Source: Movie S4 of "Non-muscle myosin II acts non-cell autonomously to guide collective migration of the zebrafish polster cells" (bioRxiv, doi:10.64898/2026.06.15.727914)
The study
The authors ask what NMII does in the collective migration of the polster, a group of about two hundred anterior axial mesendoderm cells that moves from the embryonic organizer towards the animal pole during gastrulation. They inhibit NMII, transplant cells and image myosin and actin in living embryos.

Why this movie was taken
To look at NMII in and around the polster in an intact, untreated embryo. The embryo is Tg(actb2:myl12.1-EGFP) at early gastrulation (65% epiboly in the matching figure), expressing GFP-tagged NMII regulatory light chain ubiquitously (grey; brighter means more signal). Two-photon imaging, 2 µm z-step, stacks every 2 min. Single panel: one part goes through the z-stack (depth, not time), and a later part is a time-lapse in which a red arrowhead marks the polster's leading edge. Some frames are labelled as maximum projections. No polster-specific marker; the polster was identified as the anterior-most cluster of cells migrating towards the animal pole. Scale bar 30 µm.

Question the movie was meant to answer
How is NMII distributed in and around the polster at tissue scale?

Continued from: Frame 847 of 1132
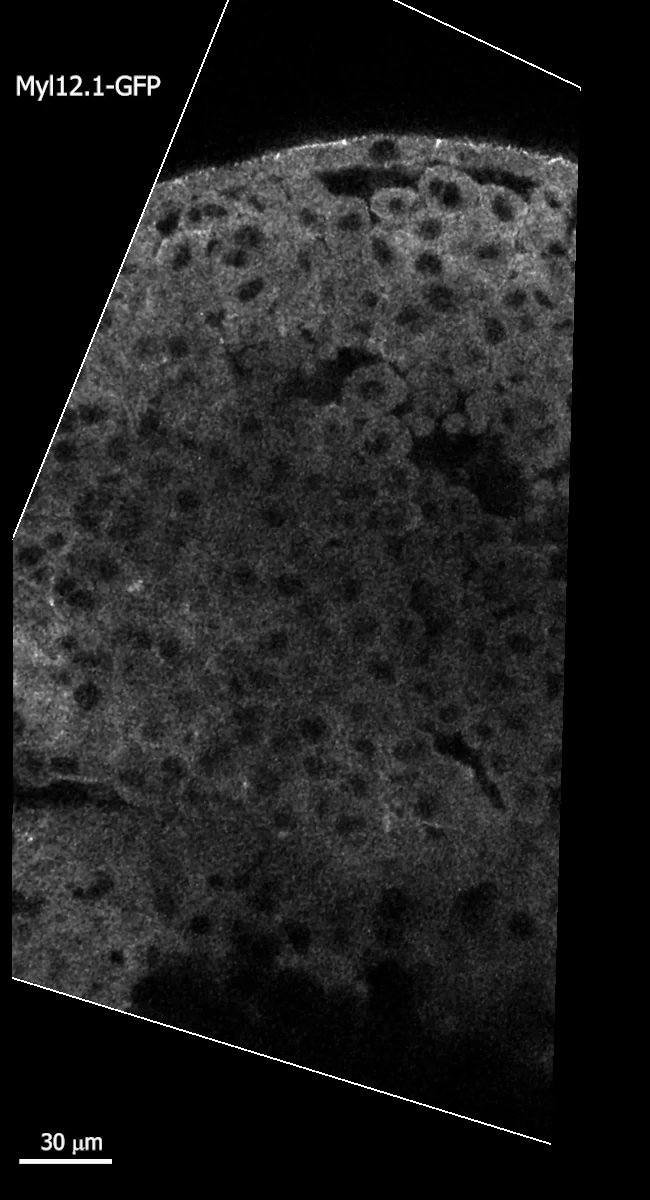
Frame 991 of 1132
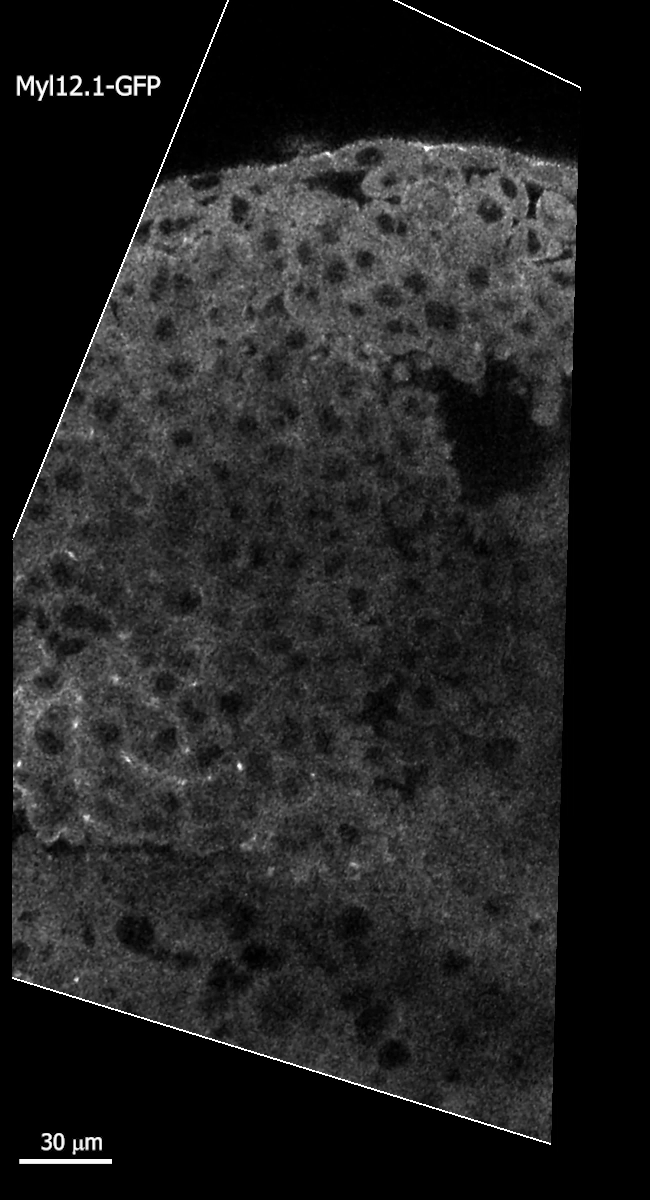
Replayed forward, the polster, no longer outlined, moves another 15–18 µm animalward and stays mostly diffuse, while the lateral marginal cells beside its rear move about as far vegetally. In these marginal cells Myl12.1-GFP is first limited to scattered, changing foci. Later it spreads along contacts, and finally it joins into a curved, broken chain across several cells. The share of bright contacts rises only modestly, mostly in the first few stacks. Because shallower planes of this flank held a similar network at the start, the change may be cells bringing it into the section as much as new recruitment. Junctions under tension as these cells rearrange or internalise remain a plausible reading.

Small gaps ahead of the polster open and close several times before cells fill them, without a myosin band forming there. Small rounded profiles also appear in the lateral fluid space and mostly leave the plane as the space widens; they are probably protrusions or cell tips passing through it.

Beneath the EVL, one deep cell rounds to about 18 µm with a myosin-lined cortex around a smooth, very dark compartment about 9 µm wide, which is gone one stack later. It is probably a nucleus entering mitosis, as nuclear envelope breakdown lets cytoplasmic Myl12.1-GFP mix, although an inclusion leaving the plane would look the same.

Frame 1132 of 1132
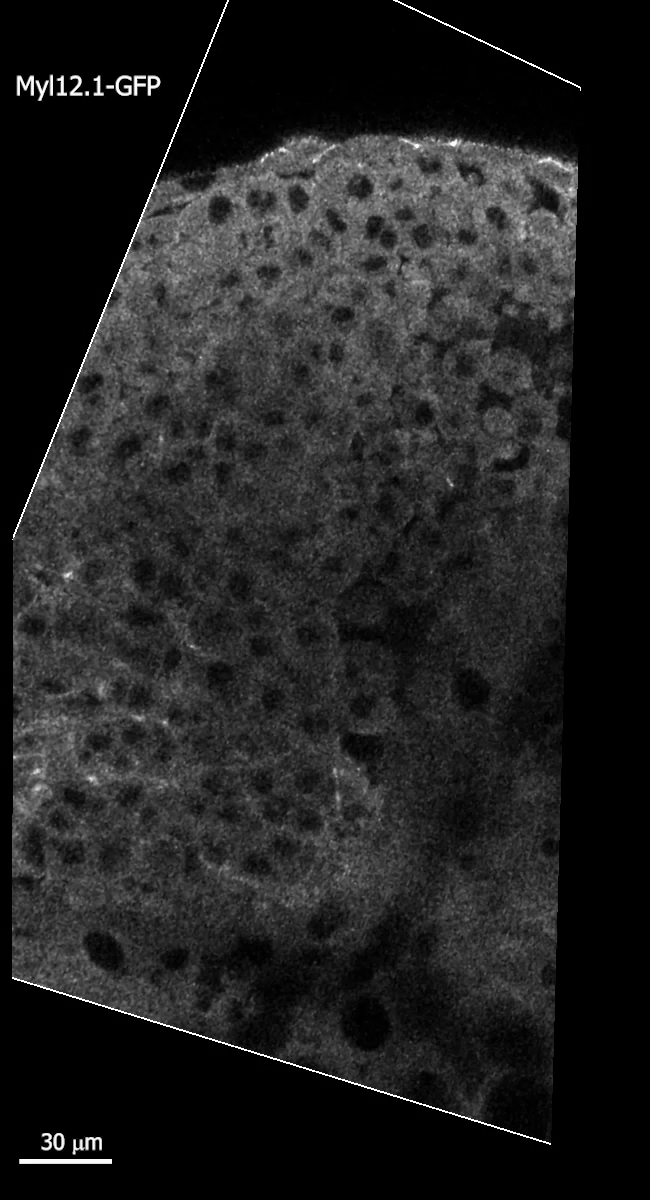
Through the end of the replay, the polster keeps moving animalward, about 20 µm more, and stays low in cortical myosin while its lateral marginal neighbours keep remodelling. In these marginal cells, the curved chain of bright contacts gives way to two broken, roughly parallel rows about 20 µm apart, and the yolk-facing edge shifts another 10–15 µm vegetally. The overall share of bright contacts hardly changes meanwhile, so contacts seem to turn over within a lasting zone of cortical myosin. Contractility may align contacts there as cells rearrange or internalise, though tension is not measured.

The fluid space beside the polster's path almost closes, and rounded cells now occupy much of it with only faint Myl12.1-GFP cortices; they probably moved in, although movement through the section could contribute. A short bright contact borders the yolk syncytial layer.

At tissue scale, cortical NMII is most evident in the EVL and lateral margin. No myosin cable surrounds the polster or marks its border with the lateral cells moving the opposite way, although weak or deep cortical signal could be missed.

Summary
Non-muscle myosin II tensions actin networks; Myl12.1-GFP shows where the motor is, not whether it is active. The projection (frame 1) shows the EVL with myosin along its junctions, strongest at three-cell vertices. The z-stack (about frames 67–250) and rotating orthogonal view (about 250–290) show depth, not time: EVL over packed deep cells and interstitial fluid, with probable yolk syncytial layer beyond. Most deep cells hold diffuse myosin, but those in one marginal flank carry it at contacts.

In the time-lapse (about frames 295–520), the marked polster front advances about 38 µm animalward over 18 stack intervals. Frames 547–583 turn the view. The reversed (583–723) and replayed (845–1132) sequences show the same time points, plus one last stack. In them the polster moves animalward as a group at about 2 µm per stack, the ectoderm ahead stays nearly still, and the lateral margin moves about 30 µm vegetally, as in epiboly. The stated 2 min per stack gives about 36 min and 1 µm/min. That is slow beside this study's control (about 2.4 µm/min, Movie S1) and published prechordal plate (2.29 µm/min, PMC4339552), so without a clock the speed is uncertain.

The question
NMII is unevenly distributed. EVL cells concentrate it at junctions and their outer surface (frames 1, 130, 583), and deep cells beside the polster's rear, near the margin, concentrate it at contacts (frames 130–157, 559–583, 991–1132). The polster, outlined at about frames 760–835, is diffuse and dim, with no supracellular myosin cable or band at its front or sides at any time point. Relative to their own cytoplasm, its contacts are no brighter than those of the ectoderm. This contrast, not raw brightness, is the fairer comparison, but dimming with depth could still hide weak cortical myosin. The movie also lacks a polster marker and the time resolution for brief events: in Movie S5, single polster cells gather cortical NMII at the rear within about a minute.

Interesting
1. The polster slides past lateral cells moving the opposite way, yet no myosin cable marks that border (frames 583–1132). The opposed movement is clear; that the border needs no contractile boundary is a guess. Test with a polster reporter, membrane tracking and laser cuts along the border.

2. Lateral marginal cells keep and rebuild myosin-rich contacts (frames 130–157, 991–1132). These may tension junctions during internalisation or rearrangement. The enrichment is fairly certain. An increase over time is not, because a dense network already lay in shallower planes at the start. Test with a mesendoderm reporter, full-volume quantification and laser ablation of the rows.

3. Rounded deep cells facing fluid mostly carry faint cortical myosin (frames 148–157, 547, 1132), so a free surface alone seems insufficient to recruit it. Moderate confidence, given depth dimming and one bright exception (frame 250). Test by comparing cortical Myl12.1-GFP with a membrane marker at matched depth, and by RhoA activation.

4. A saturated patch and foci lie near the EVL–yolk cell attachment (frames 1, 259–268). They are probably yolk-cell actomyosin, which in other zebrafish work forms a contractile band that pulls the EVL vegetally (PMC12912265). Low to moderate confidence. Test with yolk syncytial markers, actin imaging and local ablation.

